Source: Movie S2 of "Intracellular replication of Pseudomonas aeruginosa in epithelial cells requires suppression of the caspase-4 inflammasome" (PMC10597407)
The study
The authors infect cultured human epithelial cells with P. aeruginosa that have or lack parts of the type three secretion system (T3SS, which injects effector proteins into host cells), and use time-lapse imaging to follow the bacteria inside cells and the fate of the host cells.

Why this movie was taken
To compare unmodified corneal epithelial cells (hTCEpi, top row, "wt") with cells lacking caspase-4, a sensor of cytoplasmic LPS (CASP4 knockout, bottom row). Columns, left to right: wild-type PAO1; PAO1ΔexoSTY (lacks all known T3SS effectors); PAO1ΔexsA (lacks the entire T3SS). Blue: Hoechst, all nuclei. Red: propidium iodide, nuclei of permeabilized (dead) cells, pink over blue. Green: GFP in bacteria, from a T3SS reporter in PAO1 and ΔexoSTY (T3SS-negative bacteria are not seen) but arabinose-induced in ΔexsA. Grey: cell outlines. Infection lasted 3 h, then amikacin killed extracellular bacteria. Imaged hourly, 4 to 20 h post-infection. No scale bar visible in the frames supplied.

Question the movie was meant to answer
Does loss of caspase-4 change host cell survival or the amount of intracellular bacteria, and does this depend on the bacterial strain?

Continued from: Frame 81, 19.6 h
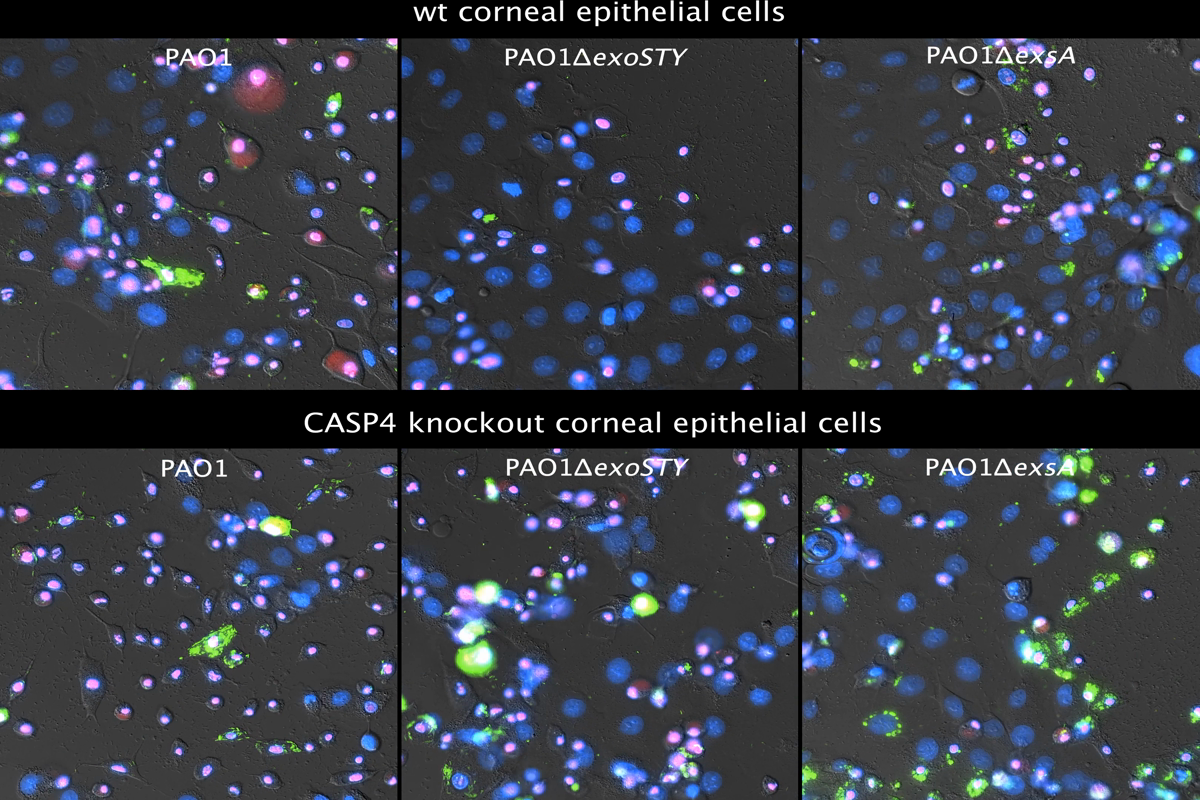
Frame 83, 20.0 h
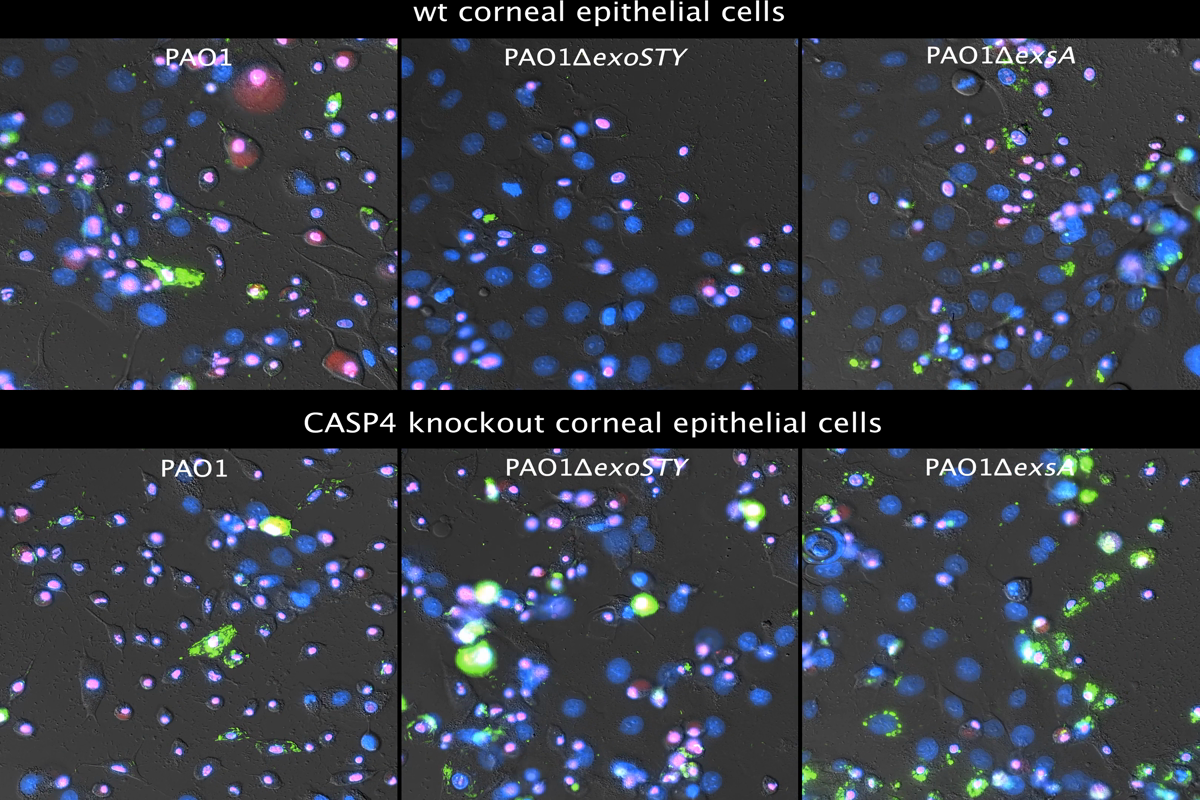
No cell, nucleus or bacterial population visibly changes over this interval. With hourly imaging, this is probably the same final time point held on screen, so it does not show that the cells have become stable.

At this endpoint, caspase-4 appears to limit bacterial occupancy most clearly when the effectors are absent. ΔexoSTY bacteria pack several knockout hosts but form only small patches in wild-type cells, where many nuclei still exclude propidium iodide. ΔexsA bacteria are also more abundant in the knockout yet stay largely punctate, so caspase-4 may restrict some mainly vacuolar bacteria too, perhaps after vacuoles leak LPS. With PAO1, both genotypes have many permeable nuclei and a few packed hosts, suggesting that effector injury largely masks the sensor's contribution.

Many knockout nuclei are permeable by now, so losing caspase-4 probably prolongs the bacterial niche rather than securing host survival. One field per condition cannot quantify these differences.

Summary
Corneal epithelial cells become a niche once *P. aeruginosa* enters them. Caspase-4 senses LPS in the cytosol and, in other work, opens gasdermin D pores that remove this niche.

At 4 h most cells were intact, with about fifteen permeable nuclei in PAO1-infected wild-type cells and three in the knockout. ΔexoSTY bacteria spread through knockout cells at 5–7 h and packed several by 8–9 h. In wild-type cells they stayed sparse while a cluster of nuclei became permeable at about 5 h; later, small patches and even single bacteria lay beside nuclei that shrank and then leaked (14–15 h). From 9 h, packed knockout hosts rounded up but mostly kept their bacteria. The largest collapsed near 14 h, and permeable neighbours multiplied at 15–20 h.

PAO1 packed a few hosts of each genotype and by 8 h was killing more knockout than wild-type cells, including lightly loaded ones, probably through effector toxicity. ΔexsA bacteria became visible at about 6 h and stayed largely perinuclear and punctate, as expected for vacuoles, yet knockout hosts at the free edge became permeable one by one at 9–14 h. Some wild-type cells kept dividing in all three fields, including PAO1 (13–14 h).

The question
Partly answered. Losing caspase-4 increases visible intracellular bacteria, depending on strain. At 9 h the bacteria-covered area was about 100-fold larger in the knockout with ΔexoSTY and about 4-fold larger with ΔexsA, but similar with PAO1 after a roughly twofold lead at 5–6 h.

Survival also depends on strain. With PAO1 the early protection has gone by 8 h (about 35 permeable nuclei against 26), and about three quarters of nuclei are permeable in both genotypes by 20 h. With ΔexoSTY the knockout is better at 9 h (8 of about 104 nuclei against 14 of 66) but loses that advantage by about 15–16 h; by 20 h about half its nuclei are permeable, against 40% in wild type. With ΔexsA the knockout is better at 9 h (6 against 24, of similar totals), and the gap narrows to 28 against 34 by 20 h. Caspase-4 loss therefore appears to delay death for the mutants, not prevent it.

These are approximate counts from single fields with differing density, and the different GFP systems make ΔexsA brightness incomparable with the other strains.

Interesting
1. PAO1-packed hosts keep their places and rough shapes for 12 h but slowly lose about 30–45% of their GFP area between 8–9 and 20 h, in both genotypes. Earlier work in these cells found that permeabilization lets amikacin in and stops bacterial replication (PMC8853526), so the late signal may be stable GFP in killed bacteria. Moderately sure; bleaching could contribute. Test: compare GFP with viable counts and a bacterial viability dye, and repeat with fewer exposures.

2. Packed ΔexoSTY knockout hosts become spheres by 9.9–10.8 h and stay full for hours. Attachment may fail well before the membrane, possibly letting loaded cells carry bacteria away. Sure of the rounding, unsure of its role. Test: image actin, focal adhesions and membrane in three dimensions, and culture shed cells.

3. Cells with few visible ΔexoSTY bacteria die in both genotypes by the same course: collapse onto radial fibres, partial re-extension, ballooning, then propidium iodide entry (wild type 12–18 h, knockout 16–20 h). This slow route probably needs no caspase-4. Dying neighbours may injure these cells, or they may hold T3SS-off bacteria that the reporter misses. The sequence is clear in one cell of each genotype, its cause unknown. Test: add a constitutive bacterial label, transfer filtered medium to uninfected cells, and inhibit apoptosis or necroptosis.

